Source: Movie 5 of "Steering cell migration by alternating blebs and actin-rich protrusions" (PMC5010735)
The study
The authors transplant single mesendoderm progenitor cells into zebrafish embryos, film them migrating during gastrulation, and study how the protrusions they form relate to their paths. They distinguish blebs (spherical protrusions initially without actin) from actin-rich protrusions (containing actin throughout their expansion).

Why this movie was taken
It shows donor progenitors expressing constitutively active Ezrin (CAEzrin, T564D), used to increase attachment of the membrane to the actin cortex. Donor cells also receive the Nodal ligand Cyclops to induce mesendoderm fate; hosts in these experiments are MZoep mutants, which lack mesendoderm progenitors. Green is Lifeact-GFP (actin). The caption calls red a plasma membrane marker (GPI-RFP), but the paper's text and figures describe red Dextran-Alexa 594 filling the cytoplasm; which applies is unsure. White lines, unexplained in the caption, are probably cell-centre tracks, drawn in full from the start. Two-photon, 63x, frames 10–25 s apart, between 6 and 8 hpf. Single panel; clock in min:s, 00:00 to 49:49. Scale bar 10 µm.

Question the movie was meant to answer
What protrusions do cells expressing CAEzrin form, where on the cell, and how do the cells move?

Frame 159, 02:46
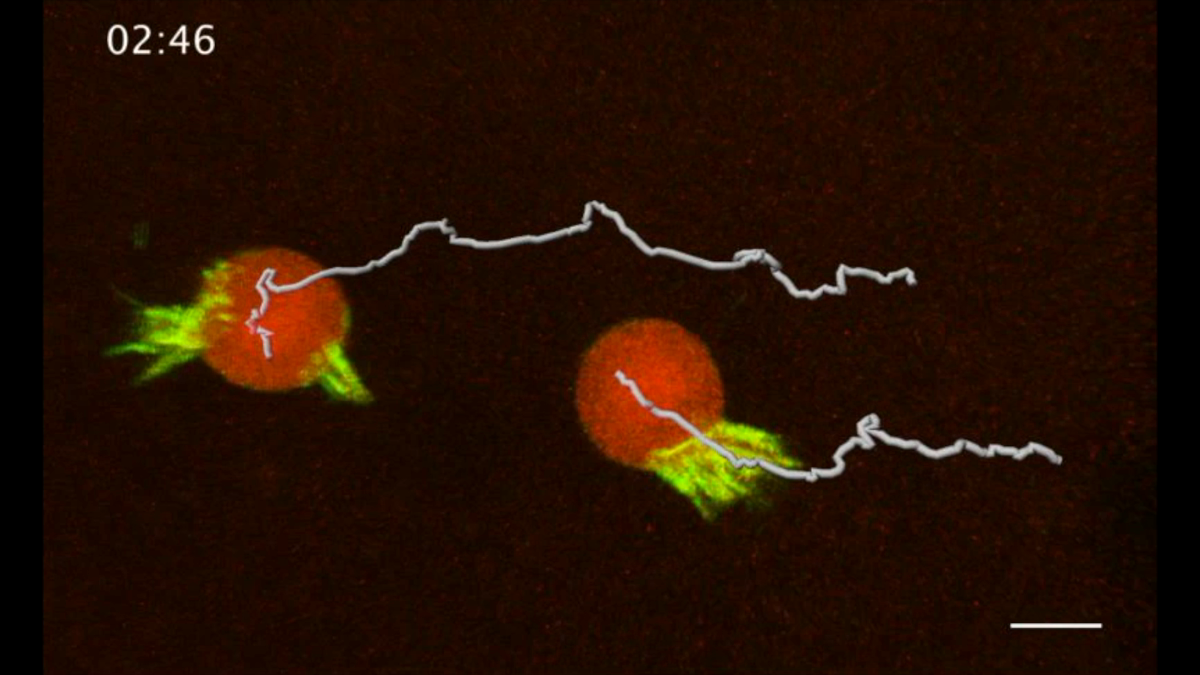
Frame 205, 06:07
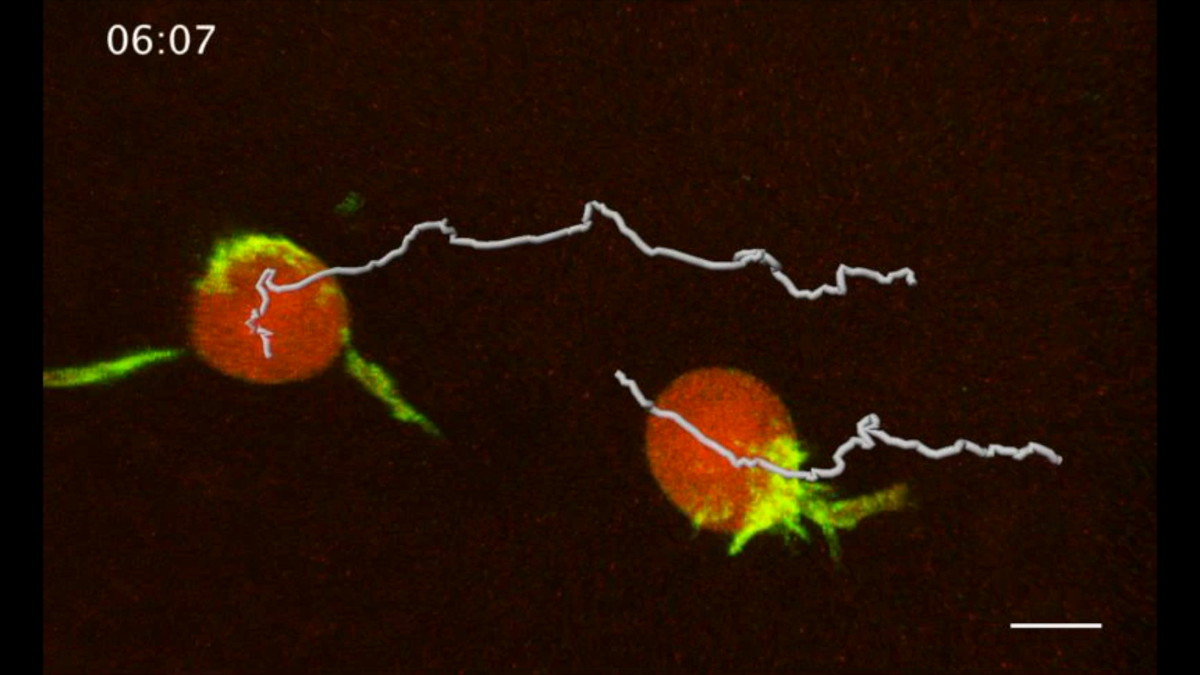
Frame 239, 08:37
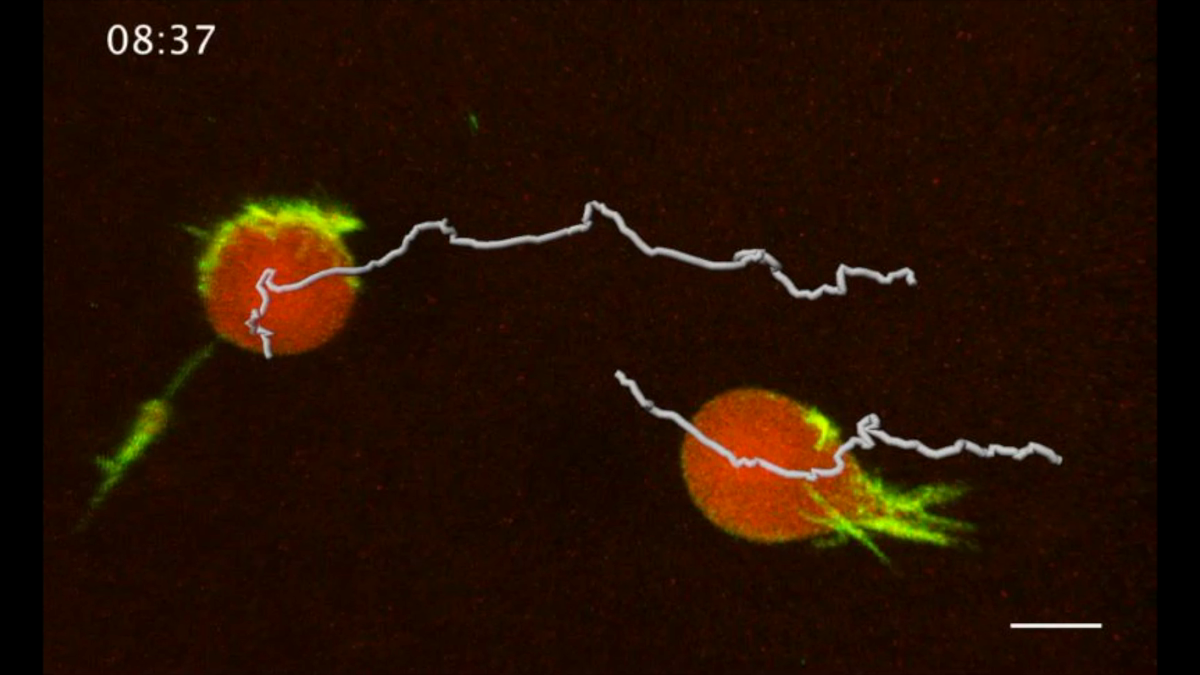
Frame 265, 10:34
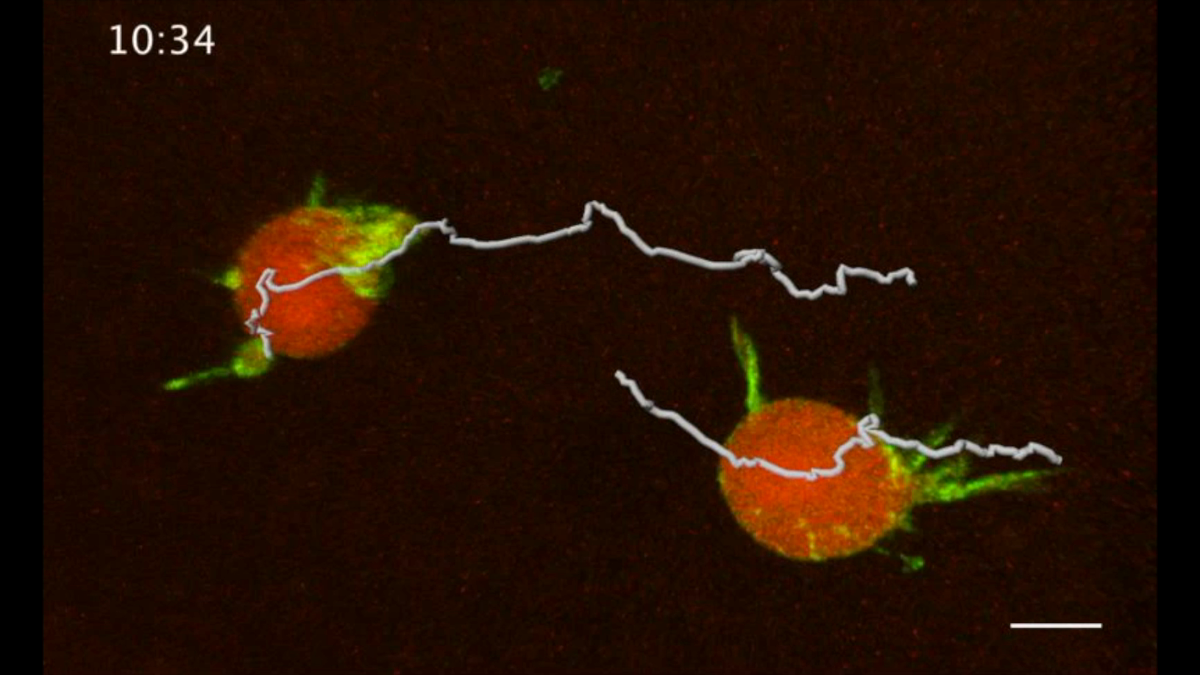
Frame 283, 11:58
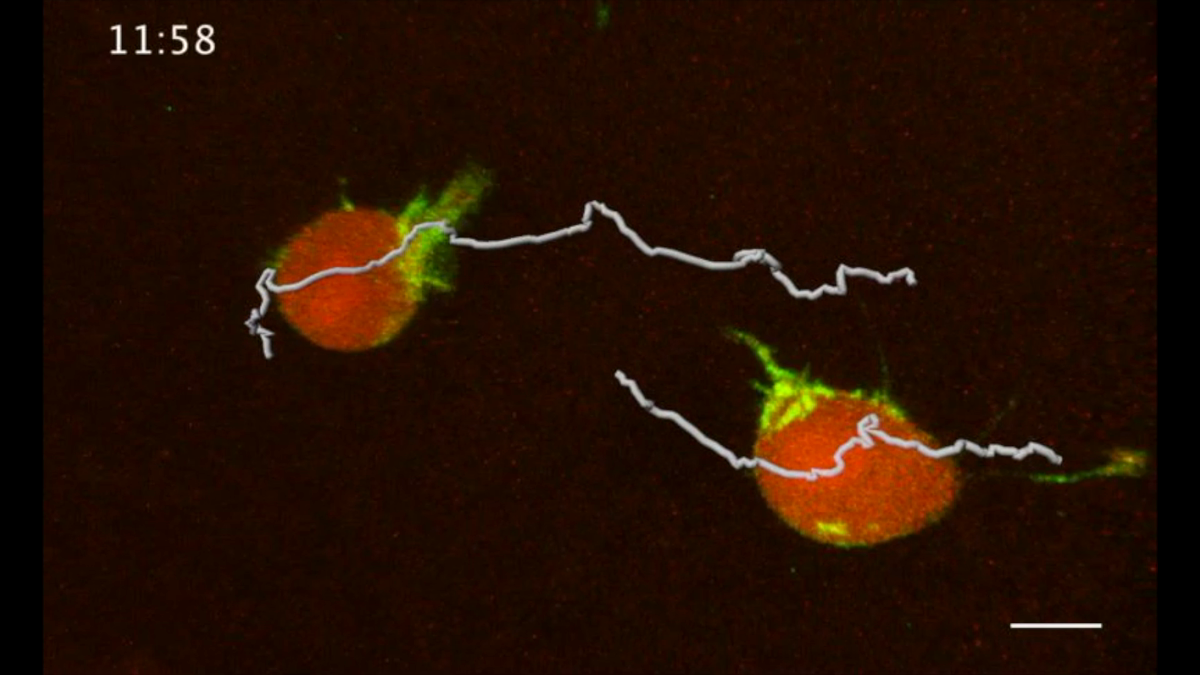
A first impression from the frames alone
A tiny actin-bearing fragment travels about 65 µm in 10 min, faster than either tracked cell. Seen in frames: a faint Lifeact speck of roughly 1-3 µm without obvious cell-body signal appears at the rear field edge by 01:23. It recurs at progressively advanced positions (02:46, 03:53, 05:33, 06:57, 08:37, 09:44, 11:08) and nears the upper field edge by 11:58. Its net direction is broadly that of the cells, but its average speed is about 6 µm/min by eye from the scale bar, against 2-4 µm/min for the cells. Its shape changes slightly, looking two-pronged at 09:44. The notes do not mention it. Inference: it could be (a) a shed protrusion fragment or cytoplast moving by itself, (b) donor material carried on or inside a faster host cell, (c) the protrusion tip of another donor out of plane, or (d) debris carried by faster flow in a different layer. The first would be novel. The second and fourth would give a local measure of host tissue motion, which the movie otherwise lacks. Weakness: identity between sampled frames is assumed from the smooth path.

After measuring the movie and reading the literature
Tiny green particle drifts and jitters past cells
One rod-like green particle about 3 µm long really does cross the field beside two migrating cells, but it jumps and turns at random like a loose speck in watery fluid with a slow drift, so it is more likely free-floating debris than a fragment crawling on its own.

The tests that would settle this, depth and contact in the raw z-stack, a host label in the same layer, and proof of donor origin, cannot be run on a projected movie. What follows concerns one particle in one of five movies.

The speck is real. It is detected at 42 of 42 consecutive time points from its entry at the left edge at 00:33 to its exit at the top at 11:58. It travels a net 68 µm in 11.4 min, about 6 µm/min, while the two cells cover 12 and 27 µm at 2.4 and 3.2 µm/min. The first reader's numbers stand.

What sparse frames hid is how it moves. It does not glide: 20 of 41 steps exceed 3 µm, 11 go backwards in x, and the path is 140 µm long. It is a rod of about 2.8 by 1.4 µm with no preferred axis (p = 0.79) that turns by a median 58° between time points. Its steps are consistent with Gaussian and show no significant memory. The diffusion coefficient is 0.11-0.18 µm²/s depending on the estimator, two to three times below theory for such a rod in water. A slow speck in Movie 2, tracked the same way, gives 0.003.

I read this as a passive particle, free in watery fluid, with drift on top (about 70%). It disfavours a crawling fragment and cargo in a host cell. Two pieces of real protrusion in this movie turned by only 6-9° per point, although one moved 4 µm per point and both tracks are short.

Some measurements go against a simple picture. Mean square displacement flattens, and single steps are too large for the lower estimate of D, so blur or mild confinement is possible. One of four correlations with the cells' steps is nominally significant (r = 0.34, p = 0.03). Donor origin is unproven: the speck has less red per green than dim donor protrusions (0.14 against 0.37), and the hosts carry dharma::GFP.

The drift along x is clear (5.4 ± 1.5 µm/min) but its cause is untested. The particle may lie between yolk and ectoderm, a space the paper names, or in the bath outside. One particle cannot measure embryonic flow.

The parts of the paper read and the figures opened do not mention it. No other movie repeats it. Detached migrasomes in gastrula cavities are the nearest known case. A sound observation, ordinary as biology.

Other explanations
1. Self-propelled donor fragment (about 5%). For: green, persistent drift, faster than the cells. Against: random steps, no held axis, low red. Not excluded by one track.
2. Cargo on or in a host cell, or pushed by epithelial arms (about 15%). For: arms push and disperse non-motile apoptotic targets in zebrafish; flattening displacement. Against: 20 of 41 steps exceed 3 µm in 16.7 s, with random re-orientation. Contact is untestable because hosts are not shown.
3. Protrusion tip of an out-of-plane donor (about 5%). For: thread-like or edge pieces in this movie can look detached, and the tracked thread piece near cell 2 moved by a median 4.0 µm per point, so step size alone does not separate them. Against: orientation does: median turn 9° (edge tip, 7 points) and 6° (thread piece, 5 points) against 58°; these control tracks are short, the edge tip is clipped by the frame and its last two points are duplicates. No thread is seen on the speck.
4. Noise or chance detections (<1%): 42 of 42.
5. Rest, about 5%: unknown.
Within the passive reading, non-donor identity (host dharma::GFP material; autofluorescent debris; contaminant) is open, perhaps 40%.

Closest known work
Nearest: PMC10698254 (opened by passages), a review reporting that migrasomes from zebrafish gastrula mesendoderm detach and redistribute to cavities, possibly moved by migrating cells or embryonic fluid. Same: small cell-derived bodies loose in gastrula spaces. Differs: tetraspanin-marked vesicles; no Brownian tracking in the passages read. Left as new: only a time-resolved track of one loose actin-channel particle, origin and compartment unknown.
PMC13522565 (opened by passages): apoptotic targets moved by epithelial arms. Same: passive dispersal in zebrafish embryos. Differs: cell contact, larger targets.
PMC5450835 (opened by passages): dextran-labelled interstitial fluid at gastrulation, including MZoep dharma:eGFP hosts. Same compartment and host; no particle tracking in the passages read.
PMC2994655 (opened by search words): companion study; no relevant fragment passage found.

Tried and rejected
Self-propulsion as main reading: disfavoured. Whole-field jitter: disfavoured, with one weak correlation noted. Tracking noise: rejected, Movie 2 speck has about 40 times lower D. Step size as a test against protrusion tips: failed, the thread piece also moved several µm; only orientation separates them. Shedding from cell 1 in view: not supported, the speck first appears at the field edge off the protrusions. True two prongs: motion during the stack is likelier. A uniqueness threshold too high for Movie 2 (19 frames) was redone (179); Movie 3's 38 frames match its 6-frame cadence. My earlier claim that the speck was nearly always the only candidate was too strong: 31 of 42.

